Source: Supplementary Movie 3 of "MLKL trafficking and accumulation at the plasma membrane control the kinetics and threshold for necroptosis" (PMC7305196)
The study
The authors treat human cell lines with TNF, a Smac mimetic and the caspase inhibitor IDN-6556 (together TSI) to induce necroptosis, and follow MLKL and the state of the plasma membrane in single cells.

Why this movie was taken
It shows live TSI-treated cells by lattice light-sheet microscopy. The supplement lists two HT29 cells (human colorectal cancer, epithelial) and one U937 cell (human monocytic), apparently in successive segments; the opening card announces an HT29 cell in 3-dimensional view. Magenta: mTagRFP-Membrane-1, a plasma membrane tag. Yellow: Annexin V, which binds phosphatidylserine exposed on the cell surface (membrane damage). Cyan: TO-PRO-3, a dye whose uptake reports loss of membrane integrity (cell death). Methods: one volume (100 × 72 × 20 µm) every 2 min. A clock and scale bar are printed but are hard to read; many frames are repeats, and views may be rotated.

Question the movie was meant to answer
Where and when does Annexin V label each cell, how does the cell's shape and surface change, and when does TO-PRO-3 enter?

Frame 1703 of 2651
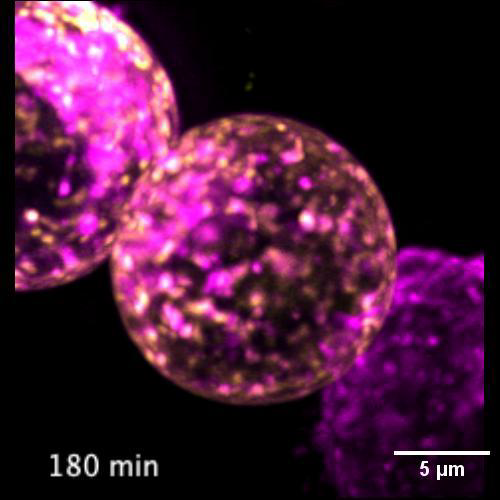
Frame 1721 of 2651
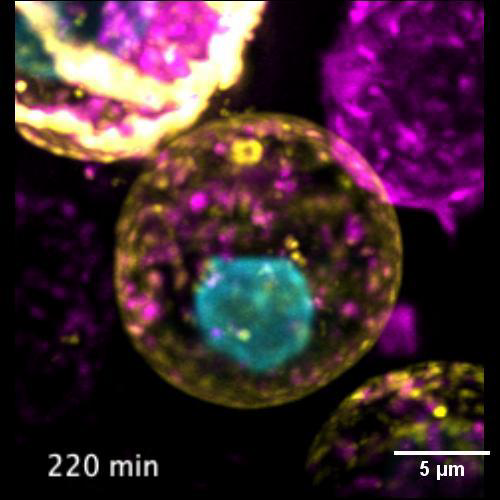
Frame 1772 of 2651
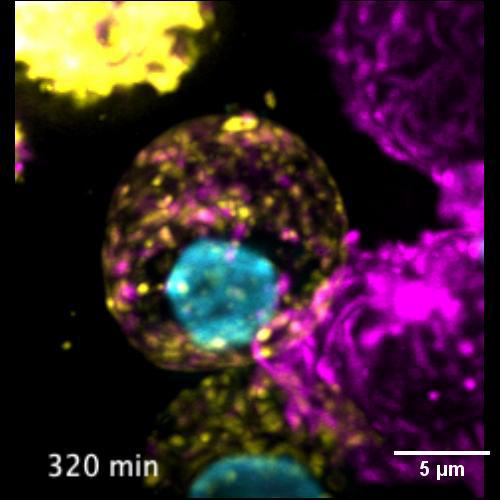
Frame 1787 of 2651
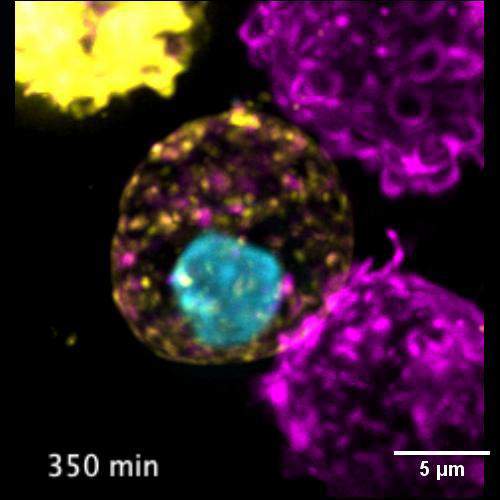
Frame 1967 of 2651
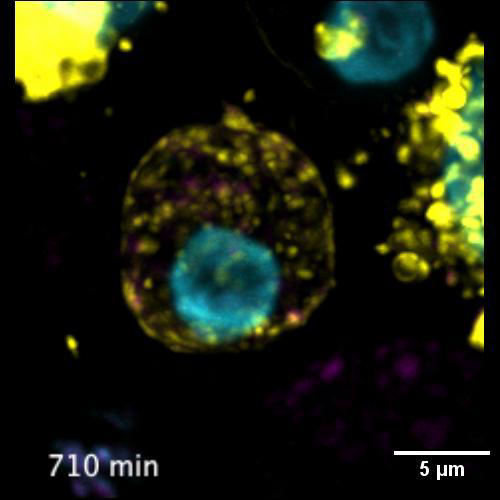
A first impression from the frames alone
Membrane tag leaves the surface rim, but not internal bodies, as Annexin V becomes continuous. Seen: the rim changes from mixed tag and Annexin V to mainly Annexin V, while tag-rich bodies inside the same cell and ruffled neighbours stay bright. In the three-dimensional view this precedes a distinct TO-PRO-3 nucleus. Established: many membrane tags of this kind are lipid-anchored to the inner leaflet next to basic residues and depend partly on its negative charge. Inference: the tag may report loss of inner-leaflet phosphatidylserine or phosphoinositides, or depalmitoylation, so scrambling could strip charge-dependent proteins from the cortex before rupture. Swelling alone would dilute the tag only modestly. Display overlap is the main alternative.

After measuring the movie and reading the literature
Membrane label fades from dying cells' edges
In all three cells followed as they died by necroptosis, a fluorescent membrane label faded at the cell edge while Annexin V brightened there, but in only one did the fading before rupture clearly exceed what swelling and bleaching could give, and its cause is untested.

First, what could not be tested. No raw volumes, second tag or inner-leaflet lipid probe are available, so the mechanism is untested. The one ordering test the movie allows came out against scrambling: in HT29 #2 edge tag fell from 171 to 45 before any Annexin V appeared, while the neighbour zone stayed flat.

The fading itself is real. Rim tag fell while Annexin V rose in 3 of 3 tracked cells. In U937 it dropped from 95 to 24 display units between 170 and 210 min. Sphere area grew at most 1.3-fold and live neighbours did not dim. Most of that loss coincided with TO-PRO-3 entry; before it, the fall was only 1.3-fold beyond area growth. Rim tag rose slightly again as the cell shrank, as concentration predicts. Internal bodies were not spared: countable bright ones fell from 57 to 19 in 30 minutes, although individual brightness fell less than at the rim.

In HT29 #1 rim tag fell from 71 to 4 before TO-PRO-3. That exceeds about twofold swelling times about twofold neighbour dimming, though black-level clipping may exaggerate it. It is 1 of 3 cells in which pre-rupture loss clearly exceeds these simple causes. In HT29 #2, from 220 min, a 1.65-fold area increase explains most of a 1.9-fold loss. In both HT29 cells core tag first rose while the rim fell, suggesting movement or retention inside, but it later fell too.

My preferred account is flattening of ruffles plus swelling, transient internal gathering of tagged membrane, and further loss at permeabilisation. The Methods primer begins MLCCM, matching the GAP-43 anchor (established knowledge). The reader's guess about tag type is sound, but such an anchor should depend little on charge. A U937 neighbour kept a strong tag rim with Annexin V present. Endocytosis and depalmitoylation remain open; projections cannot place the Annexin V-positive mass inside the cell.

The paper shows the colour change in Fig. 4a-b and internal tag masses in Fig. 5d, without comment in the passages I read. Supplementary Fig. 5d-e, the U937 figure, was not supplied. The nearest paper opened, PMC8371123, shows dynamin-2 leaving the inner face after TMEM16F scrambling. What is left as new is a description in three cells of one movie; the other movies opened carry no tag.

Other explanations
(1) Scrambling lowers inner-leaflet charge and releases the tag (about 12%). For: rim loss and Annexin V rise overlap in time. The primer encodes MLCCM, which I recognise as the GAP-43 N-terminus, two palmitoylated cysteines near basic residues. Precedent: dynamin-2 leaves after scrambling. Against: two palmitates should need little charge (established knowledge); HT29 #2 edge tag drops before Annexin V; an Annexin-positive U937 neighbour keeps a strong tag rim (150, 119, 84).

(2) Depalmitoylation (about 10%). For: would allow transfer to internal membranes and loss of soluble tag at lysis. Against: no direct evidence.

(3) Endocytosis alone (about 10%). For: Annexin V and tag overlap in the perinuclear mass before TO-PRO-3 in HT29. Against: projections cannot prove the Annexin V is internal; core tag later falls; Flotillin-1 was largely absent from the plasma membrane.

(4) Shedding of tagged bubbles: included above as possible, unmeasured; shed bubbles are reported in the paper.

(5) Bleaching or display artefact as the whole cause (about 8%). For: live-neighbour pixels in HT29 #1 roughly halve; black-level clipping exaggerates folds; red saturates. Against: U937 neighbours are stable, and HT29 cores brighten while rims fade.

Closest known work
Nearest opened: PMC8371123 (passages read). TMEM16F scrambling makes dynamin-2 puncta leave the membrane as anionic lipids escape the inner leaflet, and membrane area expands. Same: inner-face protein lost with scrambling and expansion. Differs: Ca/ionomycin, no necroptosis, lipid-binding dynamin instead of a palmitoylated tag. Left as new: only that a likely palmitoylated tag fades from the rim in three necroptotic cells; the link to scrambling is not shown.
PMC6345885 (passages read): Ca2+ in Jurkat cells gives expansion, PS exposure and shedding, or massive endocytosis without TMEM16F. Differs: no MLKL.
PMC5501695 (one keyword passage): PS exposure and vesicle release in necroptosis. Differs: no tag loss in the passage returned.
PMC12595458 (passages read): scrambling assay for lipid headgroups; no tag loss in those passages.
Not opened, abstracts only: PMC9242647, PIP2/PI4P depletion strips polybasic proteins in hypoxia; PMC10799905, endo- and exocytosis limit MLKL at the membrane.

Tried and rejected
The first automatic boundary in HT29 swallowed neighbours at 190-220 min and was replaced by fixed free sectors; sector radii in HT29 #1 depend on a centre set by eye, so its area growth is only bounded at about 2-fold. Subtractive unmixing was biased by red saturation, so B and G alone were used outside nuclei. 3D views, including the reader's frames 1388-1429, were judged only by eye because zoom and rotation change intensity. Total tag per cell was not treated as conserved, because the views are projections. Bleaching as sole cause was rejected for U937 but not fully for HT29 #1.

